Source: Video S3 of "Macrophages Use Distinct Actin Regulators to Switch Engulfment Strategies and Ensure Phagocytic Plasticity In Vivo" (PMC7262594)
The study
The authors film macrophages in living Drosophila embryos and compare controls with mutants in actin regulators, to learn how these cells take up dead cells and debris.

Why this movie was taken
It is the control (no actin-regulator mutation) for a test in which one epithelial cell on the ventral side of a stage 15 embryo is killed with a 405 nm laser (about 40 s), giving the macrophages a large corpse at a known place and time. The asterisk marks the irradiated cell. Left panel, red: mCherry-moesin, an F-actin probe expressed throughout the embryo; it also labels corpses that macrophages took up earlier. Middle, green: LifeAct-GFP, an F-actin probe expressed only in macrophages. Right: merge. Spinning disc confocal, maximum projections of a z stack (0.5 µm slices), one every 15 s. The clock reads min:s, from −00:45 to 29:45, with zero apparently at irradiation. Scale bar 10 µm.

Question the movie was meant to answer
What do control macrophages do, if anything, after a nearby epithelial cell is killed, and what shapes do their actin-rich protrusions take?

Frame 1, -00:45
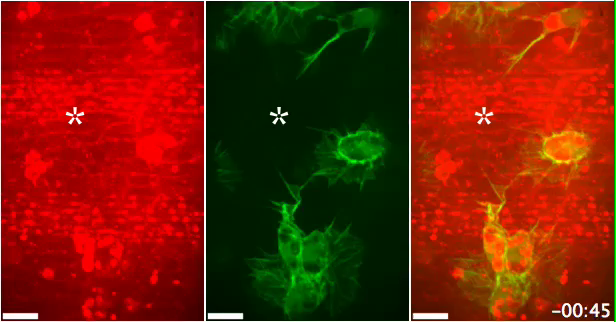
Drosophila macrophages (hemocytes) patrol the thin space beneath the ventral epithelium, crawling on broad, flat lamellae and engulfing dying cells. Other work shows that Arp2/3 builds the branched actin of lamellipodia, while Ena and formins such as Diaphanous favour long, unbranched filaments in filopodia and bundled ribs. The laser is about to create one large epithelial corpse, testing whether macrophages detect it at a distance and which of these actin structures they use to reach and engulf it.

For now the epithelium is intact. Ubiquitous mCherry-moesin shows its F-actin, including bands of bright puncta that are probably the forming denticles of the ventral belts. The macrophages are already experienced phagocytes: moesin-rich bodies fill several of them, matching LifeAct-poor holes in the clustered cells, as expected for corpses held in phagosomes.

LifeAct-GFP shows no macrophage protrusion at the target. The nearest cell, about one to two cell diameters away, has a dense actin rim around its body and a thin skirt ribbed with spiky bundles. One fine process already points roughly toward the target, so direction alone will not prove a response. Another arm meets a process from the cluster, and a third macrophage extends a long, branched-tipped arm. These are baseline exploratory shapes.

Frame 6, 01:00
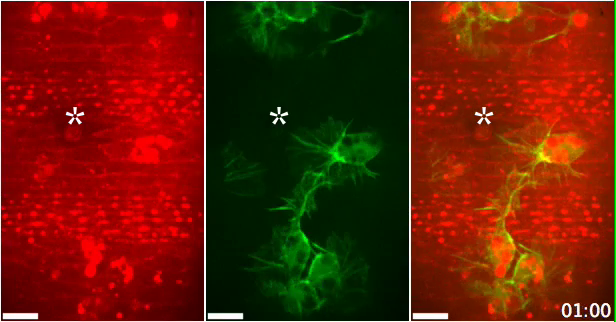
The killed epithelial cell is starting to become a corpse, and the nearest macrophage has polarised towards it without yet touching it. Ubiquitous moesin drops across the target region at 00:00, at least partly from laser bleaching, so that loss alone doesn't prove actin collapse. A faint rounded body beside the asterisk, clearer by 00:45, is better evidence and is probably the target cell rounding up.

The nearest macrophage gives up its even cortical actin rim. By 00:00 LifeAct is concentrating on its target-facing side, and by 00:30 it forms a bright focus from which bundles radiate into a broad, ribbed fan. The cell is probably combining Arp2/3-built branched sheet with bundled filaments, although LifeAct cannot identify the nucleators. The timing suits a fast diffusible damage cue, but the earlier process on this side leaves chance turning possible.

The response is not shared by all: the distant macrophage's long arm thins and shortens, while the chain towards the cluster spreads ruffles and side spikes.

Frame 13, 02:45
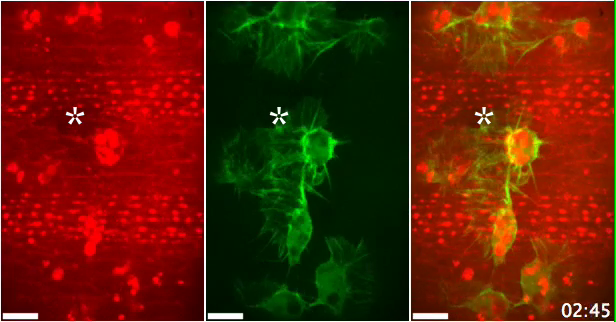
The response is now collective: several macrophages are turning towards the dying cell, which makes chance turning of one cell much less likely and favours a diffusible cue. The nearest macrophage has gone from reaching to migrating. Its ribbed fan spread first, then its body followed by roughly 10 µm, mostly after 01:30, carrying its moesin-rich corpses along. Its trailing side keeps a dense LifeAct rim with short spikes, probably contractile cortex and retraction fibres, though myosin isn't labelled.

The second macrophage frees its body from the cluster, its rear link thinning to a thread, and advances behind a broad sheet crossed by bundles. The macrophage beside the target spreads a larger lamella, and the opposite group, including the cell whose arm had shortened, now fans towards the target. The earlier lack of a shared response was therefore partly delay.

LifeAct-rich protrusions already overlap the corpse's position, but with no actin cup visible, neither contact nor engulfment is established.

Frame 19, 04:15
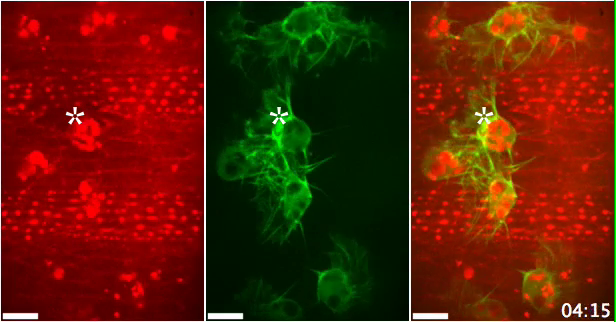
The macrophages are converging on the dying cell, with their bodies catching up with protrusions that arrived first. The nearest one moves another 7 µm or so, reaching the corpse's edge. Until about 03:15 it keeps a strong LifeAct rim all round. The rim then fades at the rear, while F-actin gathers in a dense patch facing the target, and by 04:00 a thick bundle runs past the corpse, bordered by a thin sheet at 04:15. This suggests actin is shifting from cortex to the contact side. The patch could be an early phagocytic cup, but no closed cup or newly internalised body proves engulfment.

The second macrophage follows by nearly 10 µm, its long neck shortening and thickening as its body advances, probably pulled by actomyosin. The flat macrophage beside the target gathers its moesin-rich corpses into a rounded, vacuolated body. The opposite group's bodies also advance, though their leading edge gains little. The cell left behind in the cluster keeps a target-facing sheet but doesn't advance, so protrusion alone doesn't guarantee migration.

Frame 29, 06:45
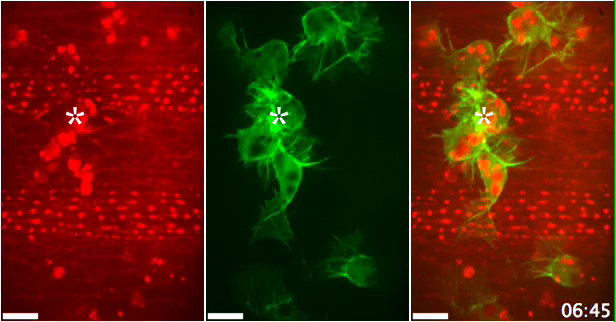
The macrophages are now packing around the corpse, and their main actin effort has shifted from reaching it to gripping it. The nearest cell's LifeAct patch enlarges by 05:00 and then persists, while its body slides about 6 µm across the target's edge. Short, ridge-like ruffles replace its long fan, as expected if adhesion and phagocytic receptors drive local Arp2/3 assembly. Overlapping cells also add to this brightness, and no sealed cup or new moesin-filled phagosome is clear.

The flat macrophage pulls its body about 8 µm inward, mainly after 05:00, with its moesin-rich corpses stretched towards the target. The second cell advances similarly and draws out a tapering tail ending in a fan, probably slow rear detachment. Its side spikes merge into one lasting thick bundle.

The opposite group splits: by 06:00 one macrophage body emerges and advances, while its neighbour shifts about 4 µm sideways, the two still joined by a LifeAct-rich bridge. The emerging cell's protrusions meet the pile without visible repulsion. Dispersing hemocytes join colliding lamellae with an actin fibre and then repel each other [PMC4398973], so attraction to the corpse may override that at the pile.

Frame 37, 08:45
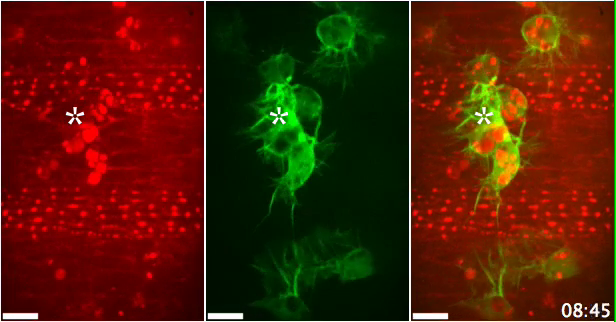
The macrophages have stopped converging as a wave and are compacting on the corpse, pulling in cell area left outside it. The second macrophage's trailing fan collapses from about 07:30 into two thin strands, probably retraction fibres left by contracting cytoplasm. The flat cell's moesin-rich corpses shift about 6 µm inward, leaving LifeAct-rich spikes at its outer edge. The advancing cell opposite loses its bridge to its neighbour by 07:15, then its backward-pointing arm, and rounds up against the pile.

At the target, ruffles resolve by 08:30–08:45 into arches around dark spaces, joined to a thick actin band. These are good candidates for phagocytic cups, but overlapping cells could look similar. The large moesin-rich body now beside the target is not new uptake: it can be followed as one of the flat cell's old corpses.

The first responder, now rounded up and dim in LifeAct, slips about 4 µm further sideways, perhaps crowded out by later arrivals; its rim dims, then returns with a thick link to its neighbour. The distant cell opposite retracts and stays away, while near the original cluster a new macrophage raises a ribbed fan towards the target, so recruitment probably continues.

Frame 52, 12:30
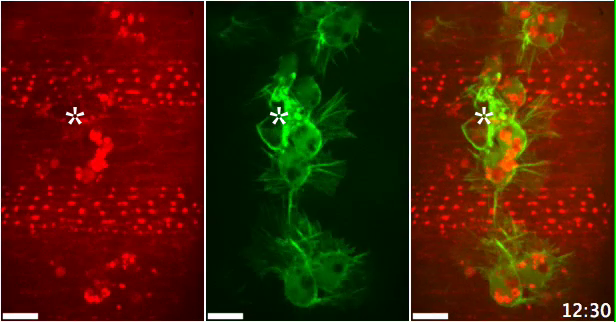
The macrophages have moved from packing around the corpse to what looks like enclosing it, while their outer sides become exploratory again. Around 10:45 a thin, LifeAct-rich arc bows out close to where the target cell had rounded up and persists, framing a dark space about 8 µm across against a thick actin band. Its place, size and persistence make it the best phagocytic-cup candidate so far, and the space holds only a faint moesin haze, as a bleached corpse might. A curved cell edge could look similar, and sealing isn't shown. The dense LifeAct mass thins after 10:45, perhaps as actin redistributes or overlapping cells separate.

The second macrophage's retraction fibres are gone by 10:00. It then slides past the flat cell and ends nearer the target, carrying its chain of moesin-rich corpses, while the flat cell, recognisable by one large dim corpse beside a bright one, is left on the outer side. From 10:45 broad, ribbed fans spread away from the corpse, so compaction was temporary. Two macrophages near the original cluster advance, and a process growing from the pile after 11:45 meets their fan, probably linking them.

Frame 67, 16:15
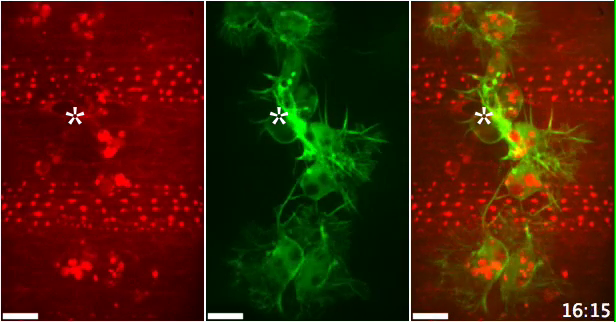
The pile is partly dispersing, with some macrophages spreading away while an actin-rich core stays on the corpse. The flat cell, still holding its large dim corpse, moves about 7 µm away, leaving a narrow neck towards the core by 15:00. The second macrophage, now nearer the target, shifts its corpses by only about 2 µm. The core's LifeAct, which had thinned, condenses into a thick oblique band, perhaps because actomyosin is pulled taut between anchored and departing cells, although overlap adds brightness.

Beside the target, the candidate cup's arc persists but becomes rounder and dimmer. In HL60 phagocytes, actin around internalised phagosomes disappears before lysosome fusion [PMC7744523], so this fits completed uptake; a rounding, relaxing cell edge fits too.

The outward fan spreads until about 15:00, then resolves into stiff spikes and short ruffles as its sheet apparently folds back. The new recruits' fan meets the departing cell; one recruit body advances about 7 µm, but neither reaches the target. A contact strand stretches into a long, thin cable that is still intact, so the adhesion holds under what is probably growing tension.

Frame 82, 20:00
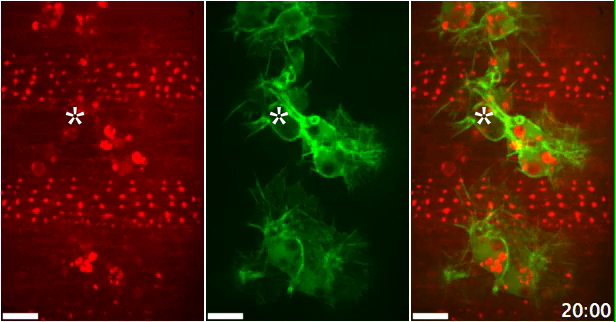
The pile is re-compacting around its core, while its links to the new recruits break. The flat cell turns back, moving about 8 µm by 20:00 and ending about 4 µm closer to the second macrophage, which hardly moves. The cable to the recruits snaps at 17:00, and its freed end bends back over their sheet; a second strand joins the two sides at 17:15 and is broken by 17:30. The flat cell's retreat probably outpulled these contacts. The recruits keep probing with a ribbed fan but do not close the gap, so attraction may be weakening.

At the target, the thick band loosens into parallel LifeAct bundles by 20:00, perhaps as stacked cells flatten. The candidate cup's rim has not kept fading; it is crisp and brighter at 20:00, which weakens the reading of a sealed phagosome shedding actin and leaves an open cup or a rounded macrophage edge. At 18:15 a rounded, moesin-positive body about 5 µm wide, without a LifeAct coat, appears within 15 s at the edge of this rim and stays. It may be part of the corpse or a neighbouring epithelial cell rounding up.

A LifeAct-dense patch has covered one of the second macrophage's moesin-rich corpses since about 17:00, and a small LifeAct ring on the same cell at 20:00 may be a small phagosome or macropinosome.

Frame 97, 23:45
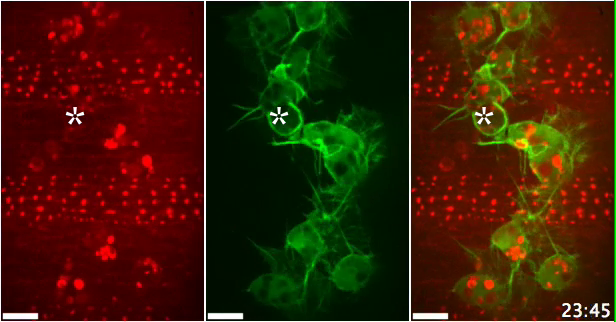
The macrophages on the corpse are pulling apart, and one appears to keep the candidate cup. From about 22:30 the thick band at the target clears and LifeAct resolves into a crisp ring roughly 8 µm across, almost closed by 23:45. It abuts a vacuolated macrophage that is probably the first responder: the dim rounded cell that sat beside the band loses its outline from about 21:30, spreads over the ring's edge and rounds up again by 23:00 with moesin-rich corpses inside. Meanwhile a gap opens between the ring and the second macrophage. This favours a large phagocytic cup, perhaps near sealing, whose rim overlapping cells had partly hidden. Still, neither closure nor a corpse inside is shown: moesin inside is no brighter than around it, and the body at its edge fades from 22:30.

The flat cell and the second macrophage round up together, leaving a stiff LifeAct bundle pointing back along the ring, probably a retraction fibre or a last adhesion.

The recruits' fan collapses into cables, and by 22:30 one meets a protrusion from the flat cell, so the link lost earlier re-forms. Meanwhile their bodies separate into compact cells joined by thin processes, and another, carrying two moesin-rich corpses, joins from behind. None reaches the target.

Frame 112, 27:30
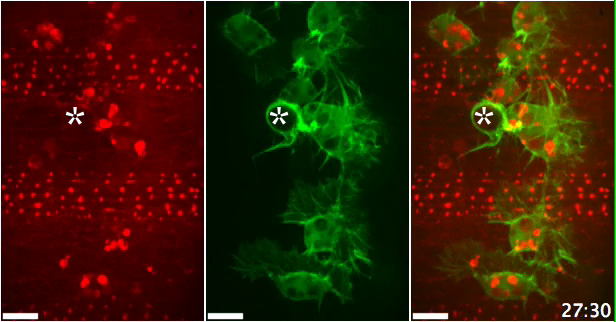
The macrophages' candidate cup now looks like an actin-coated corpse with a continuous rim, and the flat cell and second macrophage have closed the gap to it. Its LifeAct ring stays about 8 µm wide, but from 25:45 its wall thickens beside the second macrophage, joining a dense actin focus. Meanwhile both cells' moesin-rich corpses move about 5 µm towards it. This supports phagocytic enclosure, probably with continued actin assembly or contraction at the cup's base. A closed outline in projection doesn't prove sealing, though, and the ring hasn't shed actin as a mature phagosome usually does.

The vacuolated macrophage, probably the first responder, loses its spikes and slides about 5 µm around the ring, which itself only drifts slowly with the epithelium. That fits a corpse still held at the epithelium, and makes the ring's link to this cell less secure; the second macrophage may own it.

The retained bundle branches into a probing, spiky arm, while the pair respreads a ruffled lamella outward. The recruits raise sheets again, but their restored link thins to a faint strand and none arrives. Another corpse-laden macrophage wanders off alone, so attraction is selective or fading.

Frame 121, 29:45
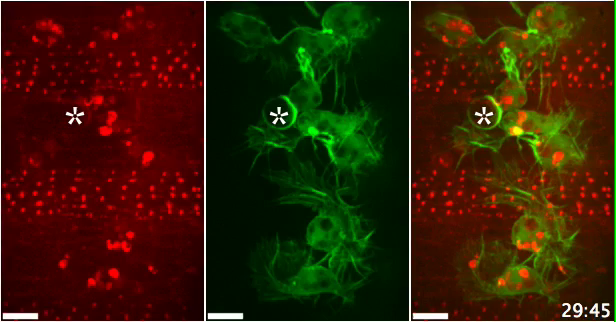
The macrophages end the movie with the corpse candidate still enclosed but its actin coat remodelled. Its ring stays 8–9 µm wide while LifeAct thins around most of the rim from about 28:15, then builds a bright crescent on the side facing the first responder and the second macrophage. Partial actin shedding after closure would fit, but the crescent could equally be a cup base or persistent contact, so sealing remains unproven.

The second macrophage's dense focus separates from the ring by 28:45 and sits as a compact spot over the same moesin-rich corpse it has covered since about 17:00, so it is more likely a lasting coat or overlap than part of the cup's wall. My suggestion that this cell owns the cup is therefore weaker, since the first responder now abuts the crescent. That cell stretches cables back to its other neighbour.

The spiky arm spreads into a ribbed fan beneath the ring. The recruits extend long-ribbed fans nearer the pile, but their bodies stay put. The wandering macrophage links to the opposite group by a thin process, so it was not isolated for long.

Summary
Macrophages patrol beneath the ventral epithelium on ribbed lamellae, already carrying moesin-rich corpses (−00:45). After one epithelial cell was killed, the nearest macrophage concentrated LifeAct on its target-facing side by 00:30 and spread a bundle-ribbed fan. Its body followed, mostly after 01:30, reaching the corpse's edge by 04:15. Neighbours turned by 02:45, consistent with a diffusible cue, which the movie does not identify. Protrusion led and bodies followed, probably pulled by actomyosin. By 06:45 the macrophages were packing around the corpse, short ruffles had replaced the nearest cell's long fan, and that first responder was being displaced to the side. From 10:45 an actin arc framed a dark space close to where the target cell had rounded up, while outer edges spread away again. The flat cell moved off by 16:15 and returned by 20:00, as the cable joining it to new recruits snapped (17:00). The cells then separated, leaving a nearly closed LifeAct ring about 8 µm wide at 23:45, touched by a cell that is probably the returning first responder. The ring was remodelled into a crescent by 29:45. New recruits from the cluster protruded and advanced but never reached the target.

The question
The movie partly answers it. Recruitment is clear: several control macrophages polarise, migrate and gather at the killed cell within minutes (−00:45, 02:45, 04:15). Their protrusions are mainly broad, thin lamellae ribbed by radiating bundles, with spikes projecting beyond the edge (00:30, 12:30, 29:45). Contact brings short ruffles and arches (06:45–08:45), then a probable phagocytic cup nearly as wide as a cell body (10:45–29:45); stretched cells draw out thin tails and cables. The arc and ring stay within about 4 µm of the killed cell's place once the epithelium's slow drift is allowed for, and drift with the epithelium while macrophages slide past, which supports a corpse inside. Engulfment is likely but unproven: the ring's interior is dim in moesin, projection hides depth, and neither sealing nor the ring's owner is certain. LifeAct does not identify nucleators, and this control alone cannot show which actin regulators matter.

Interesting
1. The ring keeps its actin for minutes and ends with a one-sided crescent (23:45–29:45). A large corpse may stall closure, or actin may reassemble on a sealed phagosome; actin flashes on phagosomes are known in other macrophages [PMC2920849]. Confidence: moderate for a cup, low for closure. Test with a membrane or PI3P reporter, a corpse label and z-sections.

2. A LifeAct-dense focus stays over one of the second macrophage's older moesin-rich corpses from about 17:00 to the end. An old phagosome may keep or regain an actin coat. Confidence: high for the overlap, low for a coat, since projection could overlay separate structures. Test with z-resolved imaging of phagosome-maturation markers alongside LifeAct.

3. Macrophages crowd at the corpse without obvious repulsion, while links to the recruits form, stretch, snap and re-form (12:30–27:30) and the recruits stall. The corpse cue may override contact repulsion near the target but fade with distance or time. Confidence: high for the behaviour, low for the cause. Test by tracking collisions with and without ablation, killing a second cell near the recruits, or cutting links to measure recoil.

